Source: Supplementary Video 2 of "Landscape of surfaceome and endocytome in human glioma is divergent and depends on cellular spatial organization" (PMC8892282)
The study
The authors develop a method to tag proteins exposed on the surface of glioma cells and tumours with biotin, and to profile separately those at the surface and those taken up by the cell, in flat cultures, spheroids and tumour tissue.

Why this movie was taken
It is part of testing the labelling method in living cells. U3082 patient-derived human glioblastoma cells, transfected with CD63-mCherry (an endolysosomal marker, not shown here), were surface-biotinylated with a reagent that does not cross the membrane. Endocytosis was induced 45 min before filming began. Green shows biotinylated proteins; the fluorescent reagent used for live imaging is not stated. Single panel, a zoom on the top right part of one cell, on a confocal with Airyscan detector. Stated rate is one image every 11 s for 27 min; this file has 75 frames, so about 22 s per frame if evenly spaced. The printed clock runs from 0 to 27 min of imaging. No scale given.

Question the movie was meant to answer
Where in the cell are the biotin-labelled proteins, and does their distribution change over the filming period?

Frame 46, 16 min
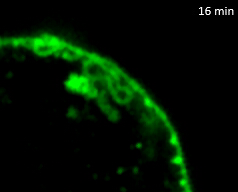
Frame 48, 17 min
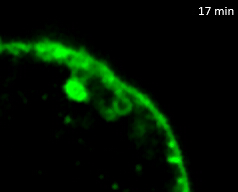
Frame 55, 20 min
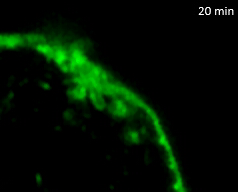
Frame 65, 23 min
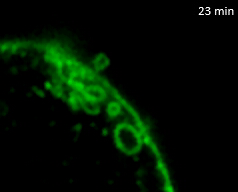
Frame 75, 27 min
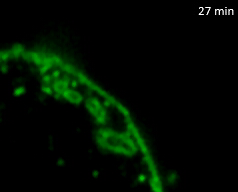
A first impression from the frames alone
The late 'endosomal crowd' may be partly a folded pocket of plasma membrane still open to the outside. Seen: as hollow profiles gather beneath one stretch of cortex, the cell edge there loses its convex curve, diffuse label persists just outside the rim, parallel membrane layers appear (frames 45-46), and later a second layer runs beside the rim. Profile walls are thin and about as bright as nearby single rim membrane, and the notes report no detectable CD63 in them. Inference: haze outside the edge could be membrane projecting further out in neighbouring planes, so this section may cut an infolded pocket, with some 'closed rings' being cross-sections of folds. This goes beyond the notes, which treat most profiles as endosomes. It matters for the method, because folded surface would be miscounted as internalised protein. Closed early compartments beneath a ruffle remain a strong alternative.

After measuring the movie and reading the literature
Late membrane rings: sealed or open is unsettled
In one glioma cell, a late crowd of hollow rings under one edge is real and carries surface-like label, but nothing in this single-plane movie shows whether the rings are sealed uptake vesicles, which seems likelier, or folds of the surface still open to the outside.

The deciding test, whether the rings are reachable from outside, cannot be run: there is one plane, one cell, no fluid tracer and no surface quencher on this cell. My substitute came out uninformative. If a pocket of outside medium lay under the visible edge, its roof should hold two membranes. I first thought ring-rim contacts proved that doubles could be recognised, but against like-for-like windows of ordinary rim they do not stand out. The roof is dimmer than the rim median in 8 of 8 late frames (0.64-0.83), which leans against a two-membrane roof, yet it is 0.97-1.15 in frames 60-63, so I claim no membrane count.

What is seen is solid within its limits. In one patch, hollow profiles gather from about frame 34, sustained haze appears outside one end from frame 41, and the edge flattens in frames 47-60 then partly recovers. Late profile walls are close to rim brightness. Their red/green ratio is at or near rim level from frame 58, while other bodies remain CD63-positive, so bleaching does not account for it. These properties suit both a fresh vesicle and an open fold.

Three of the proposed clues weaken on checking. The parallel layers at frames 45-46 trace by eye to one elongated ring. Flattening is matched in one of five other sectors without strong haze or crowd. Haze is 9.1 over the tangled end but 1.1 over the ring stretch. On the other side, haze and inside signal do rise together (r=0.84), though only 0.36 within frames 47-75, and haze plus tangle coexist again at the lower pole of the same cell.

Protrusions and an external loop leave the patch. I infer a ruffle with young macropinosomes below it, about 55%, some perhaps still closing; actin, fluid uptake and sealing are all untested. Edge radius falls 27%, so folding from shrinkage or a focus shift stays possible.

The paper shows this cell only at the start in Fig. 1F and does not describe the crowd in passages read. Its MesNa controls (Figs. 1B, S1, 4) address the general worry in other samples. The nearest opened paper, PMC8355319, already shows that spherical ruffle profiles can fail to seal; what is left is a single example in a biotinylated glioma cell.

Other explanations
(1) Folded surface pocket open to the outside for a substantial share of profiles, about 25%. For: haze and inside signal rise together over the movie (r=0.84; 0.80 after frame 20), surface-like label, second layer, puncta in the gap. Against: the correlation is 0.36 within frames 47-75, haze is mostly offset from the rings, flattening occurs in another sector without them, parallel layers trace to a ring. No neck seen; necks out of plane would be invisible.
(2) Excess membrane folded or internalised as the cell shrinks, about 12% as main cause, compatible with open or sealed. For: edge radius falls 27%. Against: the fall begins at frame 1 and is global, the crowd is local and begins about frame 34; z shift possible.
(3) Focus change bringing a pre-existing tangle into plane, about 8%. For: one plane, abrupt frame-to-frame changes (e.g. 60 to 61). Against: right rim stays narrow, rings change progressively.

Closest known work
Nearest, PMC8355319 (opened, passages): lattice light-sheet of macrophages; ruffles form macropinosomes whose walls keep a plasma membrane marker, and under PI3K inhibition fully spherical profiles failed to seal and collapsed back. Same: round shape does not prove sealing. Differs: macrophages, volumetric, no biotin.
PMC9781077 (opened, passages): in fungi, single focal sections led surface macroinvaginations to be read as endosomes. Same kind of error proposed here; different organism and dye.
PMC11542918 (opened, passages): detached MCF-10A cells with disrupted actin form about 1 um invaginations that pinch off.
PMC8261248 (abstract from search only): pinocytosis and cell volume.
Left as new: only the sighting of such a patch in one biotinylated glioma cell.

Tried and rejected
MEMBRANE COUNT: in a check ring-rim contact looked like two membranes (1223-1499, frames 60-67), but that was a maximum over 9 degrees compared with medians. Compared like for like, 11-65% of free-rim windows have a maximum at least as high in frames 60-67 and 59-81% in 68-75; using medians, 0-57% and 16-61%. The positive control therefore fails, and the claim that the roof is one membrane is withdrawn. The dim roof in 8 of 8 frames 68-75 remains as a weak observation.
GAP GREY LEVEL: 11-84 by pixel, overlapping ring lumens 12-24; cannot decide.
WALL BRIGHTNESS and CD63 do not separate open from sealed.
HAZE-CROWD correlation: largely a shared rise.
One segmentation run gave no output; body area in a check not used because the neighbour cell is included only in early frames. Searches for vacuole-like dilations and fold-confounded biotin assays gave no direct match.

